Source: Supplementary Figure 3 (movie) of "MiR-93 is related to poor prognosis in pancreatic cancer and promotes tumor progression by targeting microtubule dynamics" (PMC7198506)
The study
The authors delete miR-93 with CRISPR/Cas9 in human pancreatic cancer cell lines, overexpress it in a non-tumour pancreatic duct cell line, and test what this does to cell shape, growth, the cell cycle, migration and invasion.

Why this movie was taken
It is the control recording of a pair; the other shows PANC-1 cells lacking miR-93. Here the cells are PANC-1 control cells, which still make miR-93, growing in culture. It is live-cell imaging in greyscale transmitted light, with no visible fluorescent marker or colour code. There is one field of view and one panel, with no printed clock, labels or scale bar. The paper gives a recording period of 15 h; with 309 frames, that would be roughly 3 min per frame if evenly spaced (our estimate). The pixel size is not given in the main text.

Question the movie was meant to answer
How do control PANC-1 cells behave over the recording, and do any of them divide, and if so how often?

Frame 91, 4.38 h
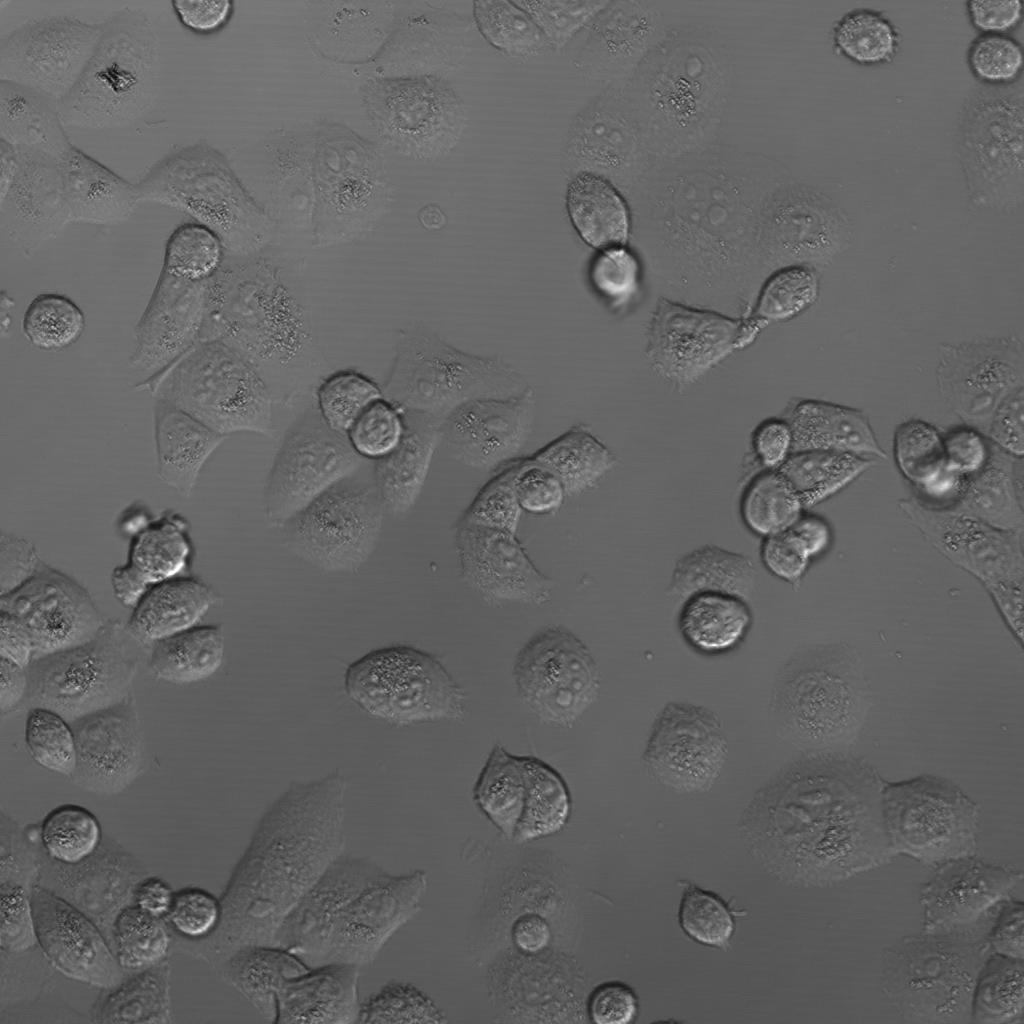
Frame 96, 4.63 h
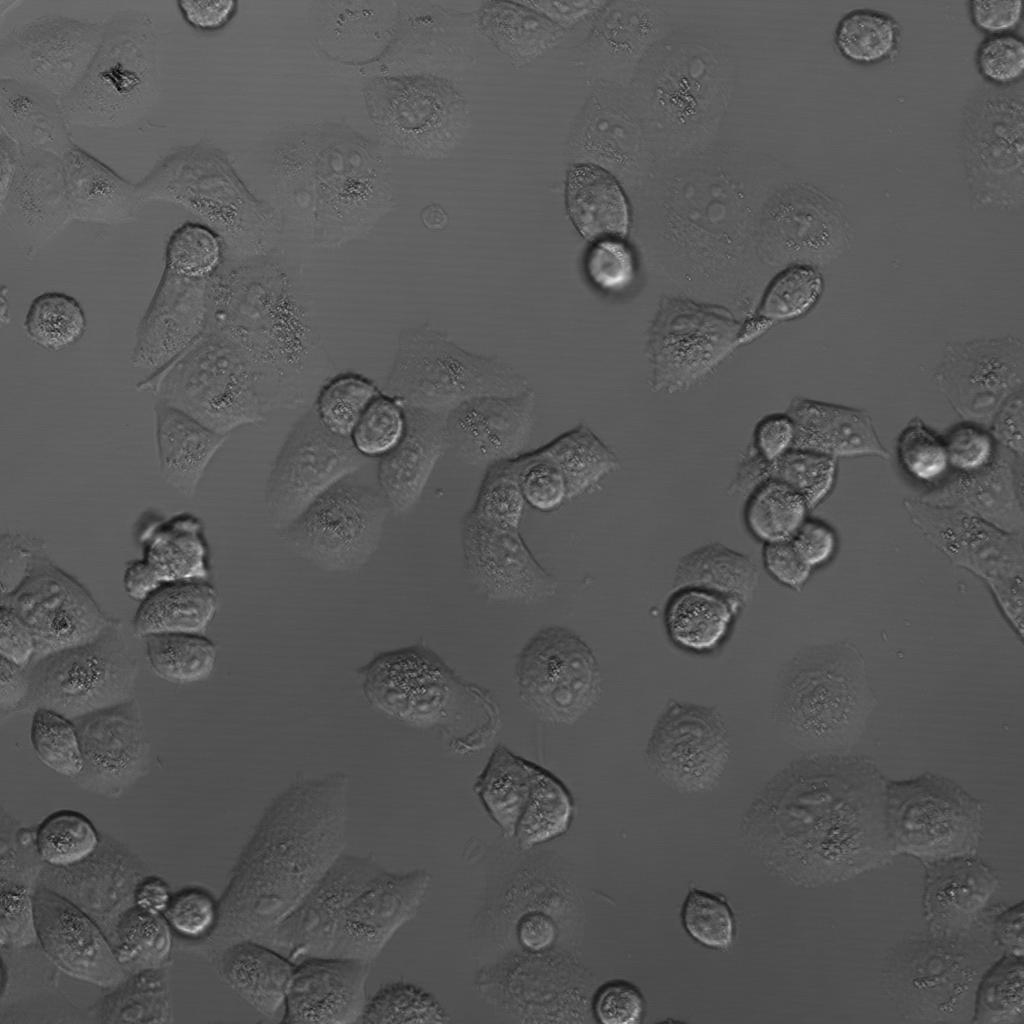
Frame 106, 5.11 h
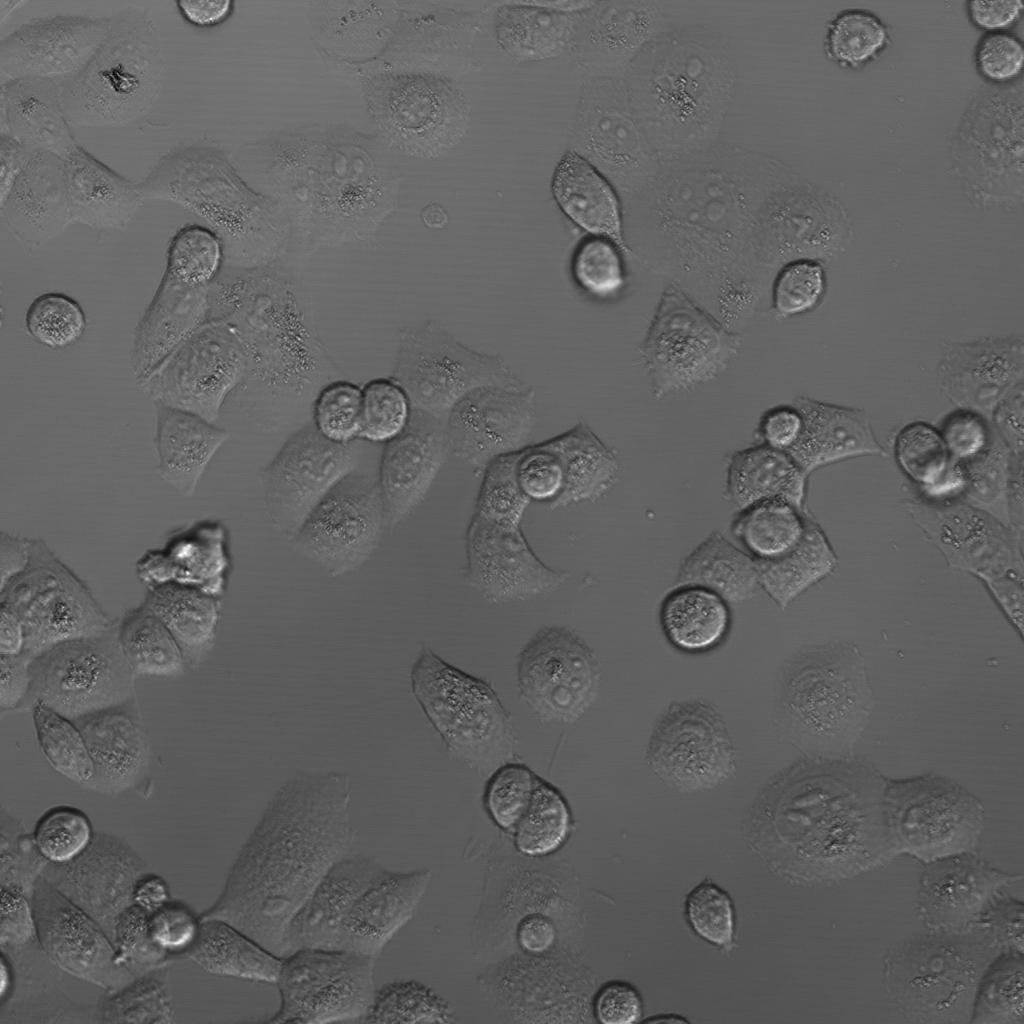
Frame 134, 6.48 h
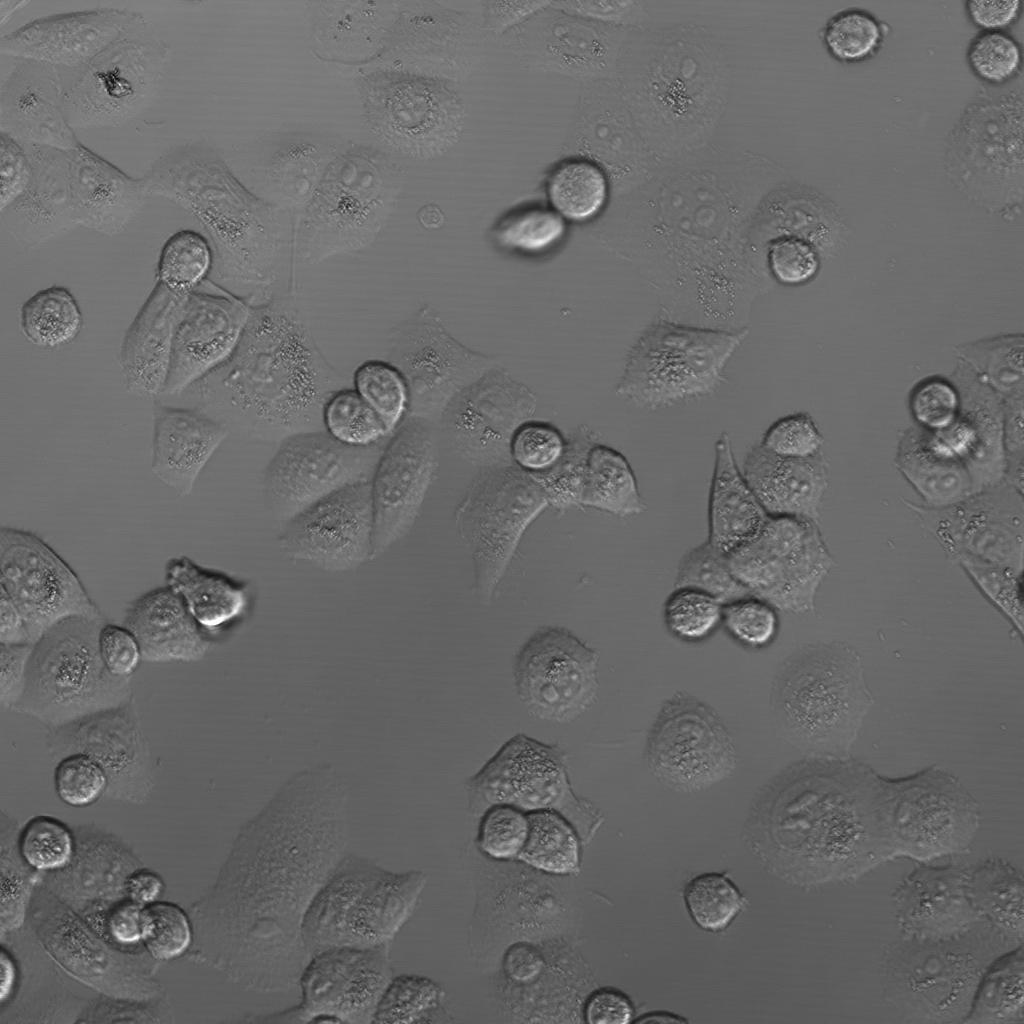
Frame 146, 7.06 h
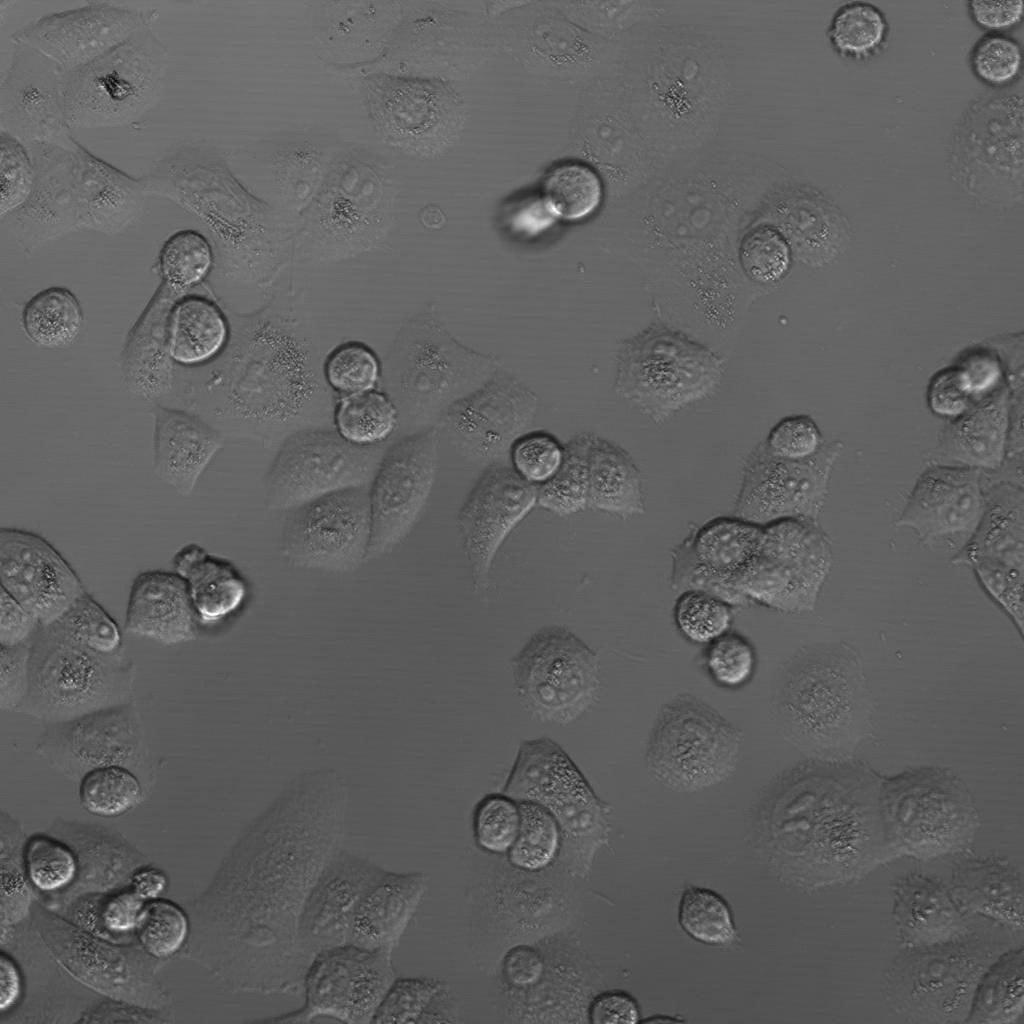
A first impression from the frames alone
Paired daughters become single bodies again in about four of ten furrowing cells. In the frames, two-lobed or two-sphere pairs later share one outline: by 5.11 h (right-hand island), about 10.67 h (upper-left), 10.71 h (upper pair) and about 14.4 h (lower edge). The upper-left body then respreads as one cell with two granule clusters. Established: a furrow that regresses before abscission leaves a binucleate cell, and substrate adhesion aids the final cut in fibroblasts (PMC6702736). Inference: poor grip of these rounded daughters stalls abscission and is a recurring route to tetraploidy here. Sister fusion, sister-in-sister engulfment or overlap remain open. If rejoining differed without miR-93, division counts based on furrows would mislead.

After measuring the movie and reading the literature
Some dividing cancer cells become one body again
In one 15-hour recording of unmodified pancreatic cancer cells, four of ten cells that pinched into two later drew back into one lasting outline, but only one of the ten is a clear failed division, one more is likely, and the other two could be cells pressed tightly together.

The deciding tests, counting nuclei and following membranes in 3D, cannot be run on these unlabelled one-plane images, and no binucleate cell was demonstrated. What follows is limited to one field.

Division ends with a furrow and then a final cut. If the furrow relaxes before the cut, one cell with two nuclei results. The first reader proposed this for about four of ten furrowing control PANC-1 cells.

The appearance is real. I counted ten furrowing cells, against eight divisions stated by the paper. Five of ten share one outline at some time; one of those five becomes notched again, leaving four. Four stay pairs and one cannot be followed. The right-island cell is clearest: two daughters stand apart at frames 83-96, their boundary is gone by about frame 100, and one sheet spreads by frame 107. The upper pair sits as two spheres for more than 1.5 h, then relaxes over about six frames into one sphere that lasts to the end. The upper-left and lower-edge pairs also round into single bodies.

The meaning is less secure. One sister pair in the same movie keeps a visible boundary for five hours, so such boundaries can be seen in these optics, which favours true regression in the right-island cell. Against: the fifth pair re-notches after nearly two hours, a pair in the miR-93-null movie shares an outline and then separates, the lower-edge sphere keeps a faint transverse line, and the upper-left body has a faint line between granule clusters that later part. A contact-line measure falls in the first two cases but overlaps its null.

I therefore support late furrow regression in one of ten cells, probably two; for the other two, compaction of intact sisters is at least as likely. The cause is untested. Poor grip is not supported: the clearest case regressed while spreading, and Ras-active fibroblasts divide even when detached.

The null movie had no scorable division, so no comparison with miR-93 loss is possible. The paper counts divisions and plots about 3.5% binucleate controls, but not rejoining. Two daughters becoming one round cell has been filmed in tumour spheroids; only the cell line and setting are new. The practical point is modest: counting furrows can overstate completed divisions.

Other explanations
1. Compaction of two intact sisters, boundary invisible in one focal plane. For: K's notch returns, F's line, D's line and parting clusters, the knockout pair that re-separates. Against: H's boundary stays visible; A's boundary disappears while the cell is flat. About 20-25% for A, 30-35% for E, 50-60% for D and F: the leading reading for D and F.
2. Sister-in-sister engulfment (mitotic entosis, PMC5505699). For: rounded daughters, single sphere. Against: no inner circle or crescent seen; E and F coalesce side by side. About 5%.
3. Overlap along z. For: E divides partly along z. Against: E sisters lie side by side at f176-210 and merge laterally. About 5% for E.
4. Fusion after completed abscission: cannot be separated from regression here; under 5% by prior knowledge.
5. Light stress or nearby dying cells as a trigger: 15 h on a laser-scanning microscope, and a dying-looking cell touches E. This would be a cause of regression rather than an alternative; untested, and there is no lower-dose movie.

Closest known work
Nearest, PMC5438690 (opened): in tumour spheroids, time-lapse shows two anaphase daughters rotating and ending as a unique round cell by 50-64 min, linked to binucleate cells. Same: two bodies becoming one rounded cell in tumour lines. Differs: spheroids of TSA/pc, Hek293 and HeLa; here sparse 2D PANC-1, with longer pairing in D, E and F. What is left as new: only the cell line and setting, in one field, and the late timing if E is true.
PMC6702736 (opened): detached fibroblasts stall before abscission and some become binucleate by regression after re-adhesion; BJ-LT-Ras cells divide while detached. Same: late regression, linked to adhesion. Differs: forced detachment, fibroblasts. PANC-1 is a KRAS-mutant line (established knowledge), which weakens the poor-grip idea.
Not opened, abstracts only: PMC5505699 (mitosis-driven entosis), PMC5412395 (v-Src and cytokinesis failure), PMC7452867 (entosis in pancreatic tumours).
No PANC-1 movie of sister rejoining appeared in the searches made; that is a limited search.

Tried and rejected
Automatic circle fitting for a mother/daughter/merged size test locked onto inner texture and neighbours; so E's size match is by eye only. Texture segmentation worked for G and C before and around division but leaked or lost area in later G frames and throughout F, so solidity is not used. The line detector overlaps with its null, even for H, and gives weak support to A and E only; F undecided. A script reuse failed. Lower-left spheres appearing around f181-205 look like rounding of existing cells, not extra divisions, though sampling there was every 12 frames; missed divisions would change the denominator of ten. B could not be followed.

